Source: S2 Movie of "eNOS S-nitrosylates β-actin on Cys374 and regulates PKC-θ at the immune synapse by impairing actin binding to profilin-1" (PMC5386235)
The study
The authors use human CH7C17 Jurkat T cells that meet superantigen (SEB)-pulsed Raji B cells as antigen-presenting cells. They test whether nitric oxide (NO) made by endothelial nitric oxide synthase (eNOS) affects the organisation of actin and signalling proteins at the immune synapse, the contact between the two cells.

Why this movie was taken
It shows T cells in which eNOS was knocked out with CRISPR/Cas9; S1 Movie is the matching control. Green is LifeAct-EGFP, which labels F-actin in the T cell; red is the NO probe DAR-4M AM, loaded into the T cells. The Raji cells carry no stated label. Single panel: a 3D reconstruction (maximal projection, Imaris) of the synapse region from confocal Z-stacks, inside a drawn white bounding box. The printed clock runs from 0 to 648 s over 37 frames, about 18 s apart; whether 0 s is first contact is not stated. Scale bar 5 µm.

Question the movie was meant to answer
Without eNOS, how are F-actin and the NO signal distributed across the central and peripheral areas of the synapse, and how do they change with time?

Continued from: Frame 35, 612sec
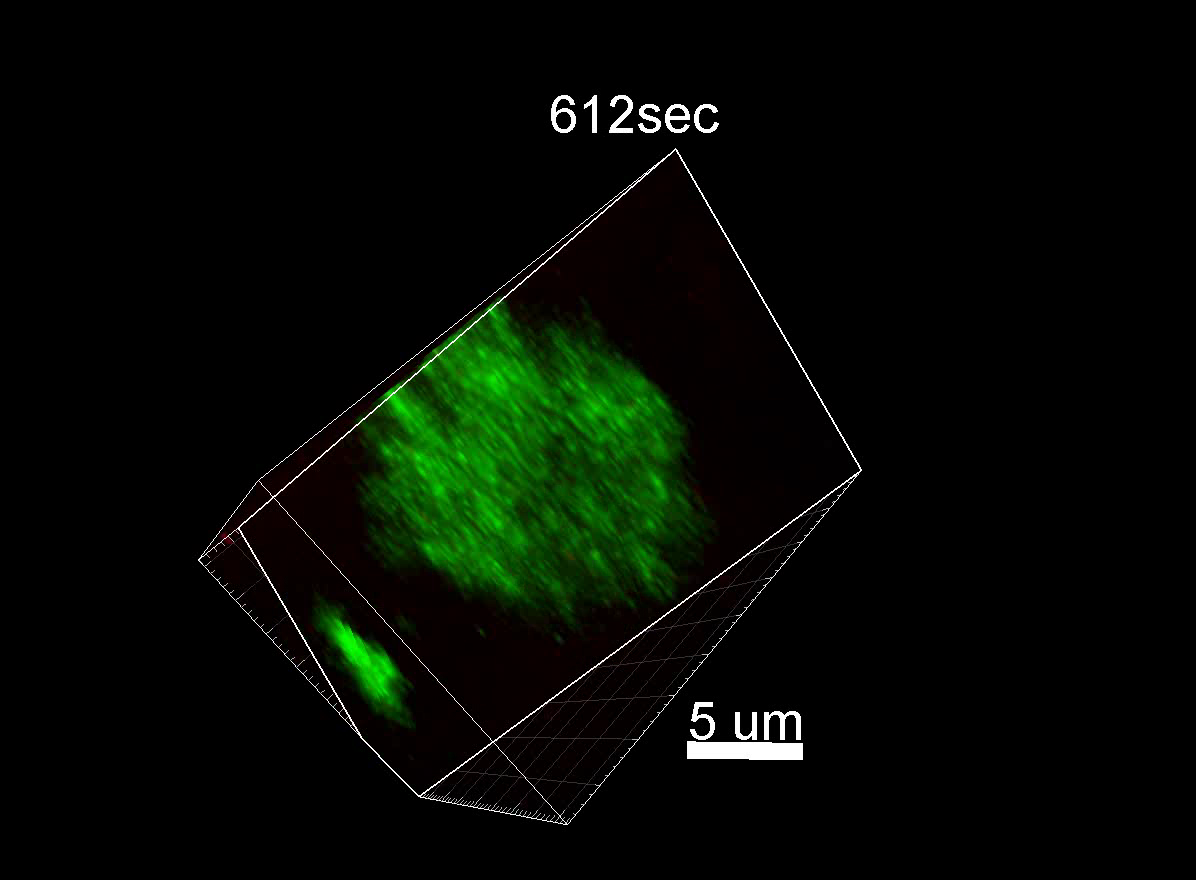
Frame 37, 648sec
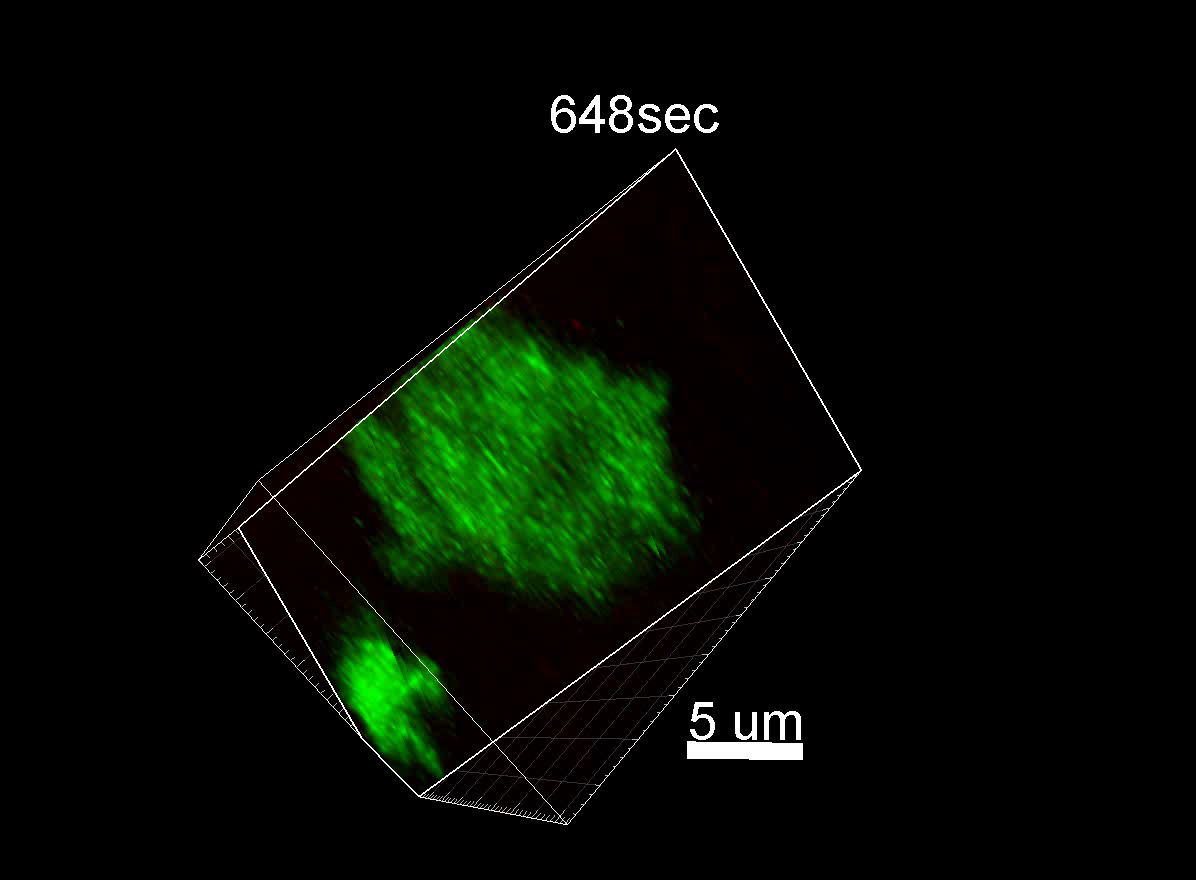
The T cell fails to reopen its clearing while its rounded contact breaks back into lobes. At 630 s a shallow dim area lies inside a brighter arc on the side away from the neighbour, hardly deeper than at 612 s, and by 648 s F-actin is more even across the contact than at any time since 108 s. Assembly or redistribution thus still outpaces removal. The far flank draws back by about 1 µm, removing one lobe and its notch but leaving a pointed corner. The facing flank extends a lobe by about 1.5 µm beside a new recess, and a gap at the cropped edge opens at 630 s and refills by 648 s, probably because protrusion and contraction or disassembly remain locally controlled.

The neighbouring cell narrows further at 630 s, then widens into a bright mass with a side lobe, so its narrowing was not a final departure. A depth shift could contribute.

DAR-4M shows only faint specks. Over the whole movie this eNOS-deficient cell clears F-actin for minutes but then loses the ring, without sustained NO enrichment in rim or centre. The control T cell, by contrast, still has an F-actin-poor centre with strong DAR-4M signal in it at 648 s. One cell of each kind cannot show that eNOS loss caused the difference.

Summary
SEB on the Raji cell engages T cell receptors, whose signalling generally drives Arp2/3 actin assembly at the synapse edge. Inward flow, contraction and disassembly can then thin F-actin in the centre (PMC4779853). The balance of these processes kept changing in this eNOS-deficient T cell. At 0 s, LifeAct marked a lobed patch of about 55 µm² without a ring. The contact rounded by 72 s and spread to about 135 µm² by 126 s, then stayed near 130-155 µm². An early gap opened at 54 s and refilled by 90-108 s. A second, off-centre clearing appeared from 126 s and was most ring-like at about 252-324 s, roughly 5-6 µm wide. It lasted over five minutes while the edge protruded and retracted; one lobe advanced about 3 µm by 360 s and was mostly withdrawn by 414 s. The gap weakened from 432 s and had largely filled by 486-504 s. Only shallow, shifting thinning followed, and F-actin was nearly even at 648 s. A brighter, probably separate cell moved alongside from 234 s, left, and reappeared by 414 s.

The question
Without eNOS, F-actin went from a peripheral ring around an off-centre, F-actin-poor area (144-432 s) to a largely filled contact (486-648 s). F-actin clearing can therefore occur without eNOS in this cell, but it did not last. DAR-4M stayed at the same low level in centre and periphery, barely above its surroundings, with only changing specks. In the control movie (S1), strong DAR-4M patches filled the centre from 0 s, at several times the level near the edge, and widened with time; the F-actin-poor centre opened by about 54-72 s and was still there at 648 s. Loss of the central NO signal is thus the clearest difference and fits eNOS as its source; other work places active eNOS on the T cell Golgi after antigen stimulation (PMC8137968). Weaker probe loading here cannot be excluded, since even the control's edge is brighter in DAR-4M. The F-actin difference is less certain: the cells are viewed at different angles, this one is cropped, and there is one of each.

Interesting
1. The T cell cleared F-actin in bouts (54-72 s, then 126-468 s), whereas the control held its clearing. Assembly and removal may sit closer to balance without eNOS-derived NO. I am fairly confident of the refilling, since the rim kept its density while the interior recovered, less so of its cause, because a depth change could mask a gap. Tracking actin flow by TIRF on SEB-presenting bilayers in many control and eNOS-deficient cells, with and without an NO donor, would test this.

2. The edge and centre were partly uncoupled: a lobe advanced and withdrew (324-414 s) while the clearing survived. Separate local control is plausible, with moderate confidence. Correlating edge speed with central F-actin across many cells, alongside a WAVE reporter, would test it.

3. The flank facing the bright neighbour bulged about 2 µm to meet it at 504 s, then drew back as the neighbour withdrew (522-540 s). The two edges may respond to each other, but confidence is low: the flank bulged again by 558 s and gained a recess by 648 s without touching, so its own turnover may suffice. Comparing isolated and crowded conjugates, with a membrane dye, would test this and confirm two cells.

